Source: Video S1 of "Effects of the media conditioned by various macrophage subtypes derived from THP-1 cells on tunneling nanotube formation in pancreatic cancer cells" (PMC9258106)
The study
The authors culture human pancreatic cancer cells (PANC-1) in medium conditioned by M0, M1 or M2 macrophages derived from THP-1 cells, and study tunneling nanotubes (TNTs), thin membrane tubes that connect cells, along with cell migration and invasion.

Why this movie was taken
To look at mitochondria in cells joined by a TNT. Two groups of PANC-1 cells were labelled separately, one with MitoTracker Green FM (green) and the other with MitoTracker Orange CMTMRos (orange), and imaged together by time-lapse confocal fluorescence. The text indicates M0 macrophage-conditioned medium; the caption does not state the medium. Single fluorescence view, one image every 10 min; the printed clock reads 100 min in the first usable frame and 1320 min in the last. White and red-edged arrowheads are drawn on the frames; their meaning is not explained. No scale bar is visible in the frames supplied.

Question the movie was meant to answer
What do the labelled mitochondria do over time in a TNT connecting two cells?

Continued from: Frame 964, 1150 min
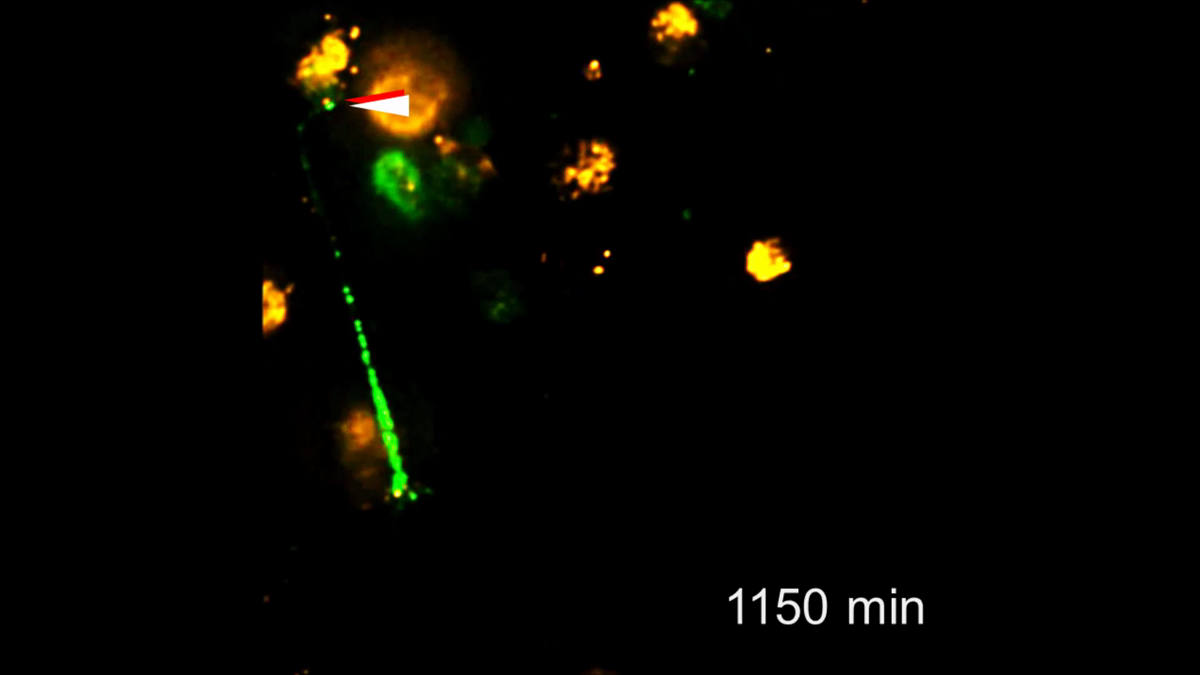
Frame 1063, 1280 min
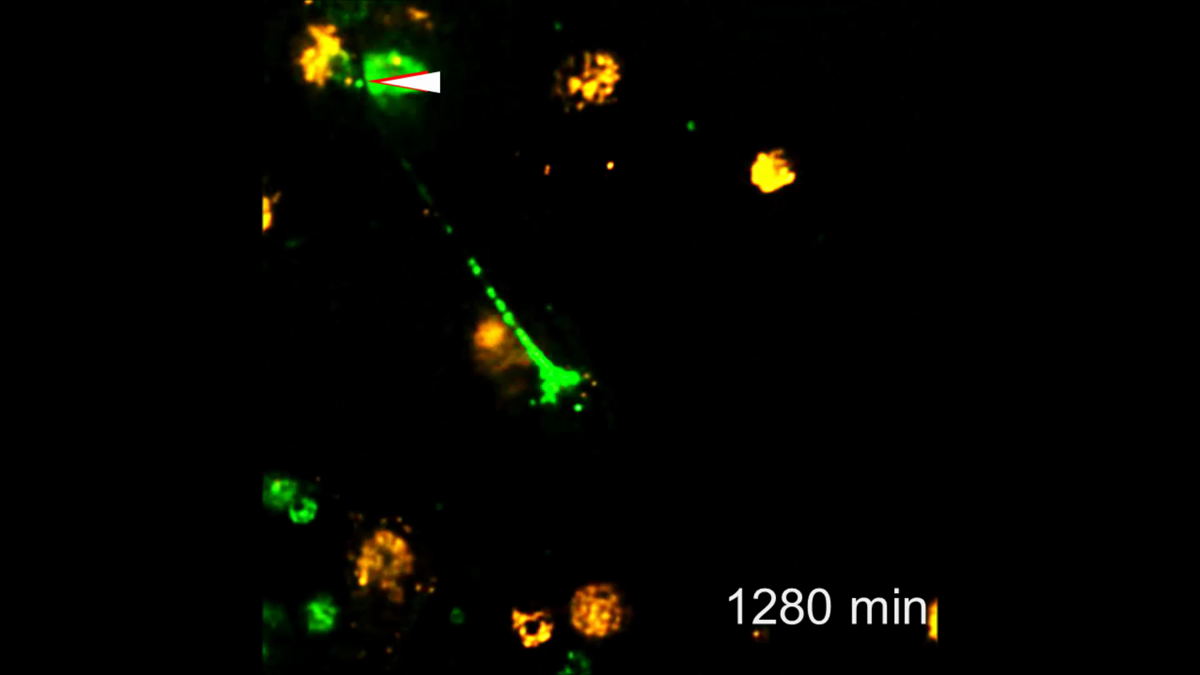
The Green cell migrates sideways while dragging the bridge into a straighter line, then shortens its body. Relative to stationary debris, its free end moves steadily by more than two rounded-cell diameters. The second, dimmer Orange cell keeps pace, still pressed along the Green cell's flank, while the original rounded cell is left far behind at the edge of the field. The upper Orange cell and the marked puncta come about one diameter toward the Green cell, mostly after 1210 min. The hooked bend disappears by then, so it was not a fixed anchor. From about 1230 min the elongated body compacts and its mitochondria fan into branched clusters at the free end, probably renewed spreading there.

The beads near the neck keep their order and spacing throughout, which fits carriage with the tube rather than motor transport. The overlapping Green punctum and Orange spot are again separate by 1210 min, arguing against fusion.

The swinging bridge now meets the neighbouring Green cell, and the marked puncta lie at its edge. This contact could hide or replace the original attachment, so the partner remains uncertain and no transfer is shown.

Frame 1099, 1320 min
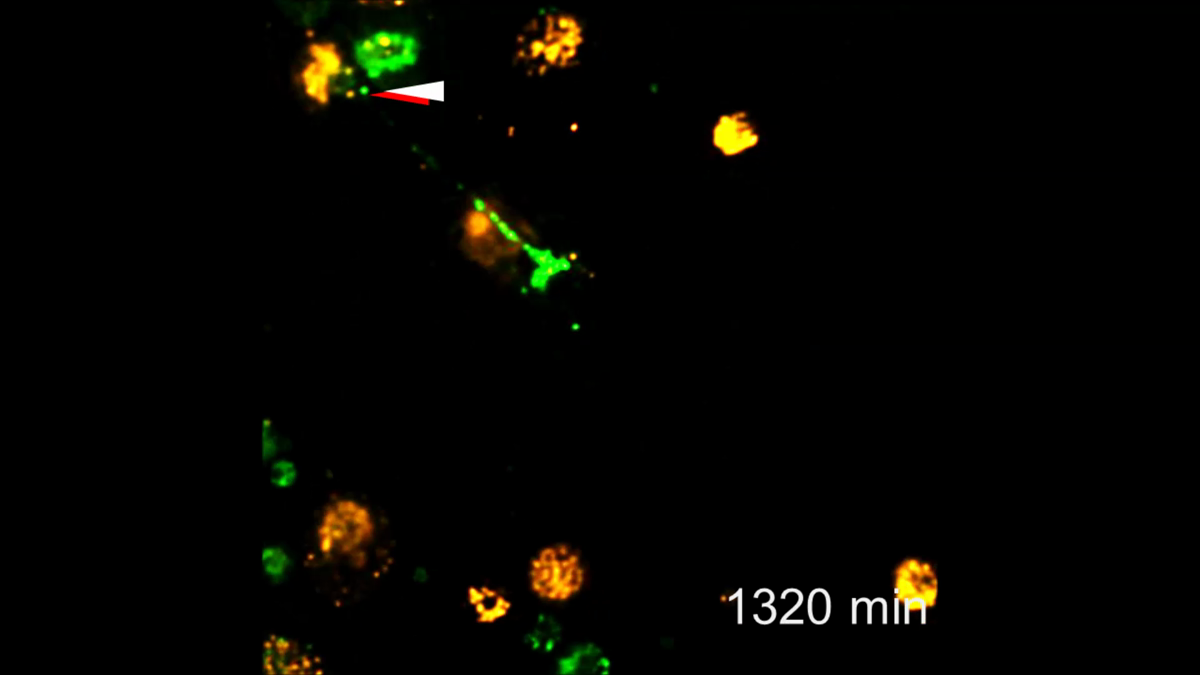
The bridge ends the movie contracting as its two ends converge. Relative to stationary debris, the Green cell advances by just over one rounded-cell diameter, fastest after 1290 min, while the upper Orange cell and marked puncta come about one diameter toward it. The connection shortens by about a quarter yet stays nearly straight, so tube membrane is probably being taken up under residual tension rather than left slack. The Green cell's solid neck shortens and its beads crowd together, suggesting uptake there; the outer segment shortens too, though its faint last stretch is only partly traceable.

The neighbouring Green cell lags, opening a gap beside the Green punctum, which stays with the upper Orange cell and faint Green material. This weakens my suggestion that contact with that neighbour replaced the original attachment. The second, dimmer Orange cell at the Green cell's flank moves up under the beads, but overlap does not show entry.

Mitochondria-like puncta thus mostly ride a moving, remodelling bridge; the movie shows no completed transfer.

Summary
A PANC-1 cell labelled with MitoTracker Green stays joined for about 20 h, by a long thin bridge, to a group containing an Orange-labelled cell and faint Green material. The bridge runs into this faint Green sheet, which moves together with the Orange cell from about 890 min; whether it is that cell's own margin or another weakly labelled cell was never resolved. The bridge is a mechanical, remodelling link. It lengthens as the ends separate (190–400 min), straightens as the Green cell swings sideways (430–520 min), shortens as that cell crawls along its line (640–890 min), slackens briefly (1080–1110 min), swings and straightens again (1150–1280 min), then contracts with little slack (1290–1320 min). Membrane is probably drawn out and taken back in at the ends.

Mitochondria-like puncta sit along it. Until about 550 min they behave unevenly: the Green punctum stalls or creeps outward while Orange spots turn back toward the Green cell (370–510 min). The brighter Orange spot halts beside the rounded cell, then turns back from about 600 min; the spot the Green punctum passes at 600–610 min is a fainter one, marked only from 550 min. By 830–860 min the marked Orange spot is ahead again. From 640 min the Green punctum and the Green cell's tip or beaded neck often move together at constant spacing, as expected for cargo carried by a moving tube. From about 1010 min the Green punctum lies near the far group and stays there.

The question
Partly answered. A Green punctum leaves the Green cell's vicinity (100, 320 min), passes a faint Orange spot (600–610 min) and reaches the far group's edge by 1010 min, where it remains at 1320 min. Orange spots move the opposite way at 370–510 min, so two-way motor transport is possible, but they are slow, and much of the later motion is explained by the bridge and its cells moving. No punctum is seen entering a recipient cell. Without a membrane marker, depth information or an open-end test, the movie cannot show that puncta lie inside the tube, and loose Orange fragments visibly line up along it (560–640 min). The 10-min interval, with some longer gaps, and crowding make Orange identities uncertain. Dye transfer remains possible: in other work, red blood cells, which lack mitochondria, passed MitoTracker Red and Green signal to cultured cells (PMC10917768). There is no comparison medium, so no M0 effect can be inferred.

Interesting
1. Mitochondria bead along the Green cell's neck (from about 760 min) and keep their order during migration, crowding together as the neck shortens at 1320 min. The neck may be a reservoir where tube membrane and organelles are exchanged with the body. Moderate confidence; test with a membrane dye, photobleached marks on the tube, and actin or microtubule inhibitors.

2. A second, dim Orange cell appears to switch from one flank of the Green cell to the other between 840 and 850 min, then stays against it and travels with it for more than three rounded-cell diameters (1080–1320 min), while the original rounded Orange cell stays behind. Adhesion between the two or shared traction could couple them. Moderate confidence that they move together, low on cause; test with membrane and cadherin labelling, laser separation and traction imaging.

3. A spread Orange cell rounds up at 390–400 min, without dividing through at least 760 min, and a neighbouring Green cell containing Orange-positive spots condenses by 370 min. This could be stress, death or, for the former, mitotic arrest, perhaps worsened by dye or light. Low confidence on cause; test with chromatin and caspase reporters, plus unlabelled and low-light controls.

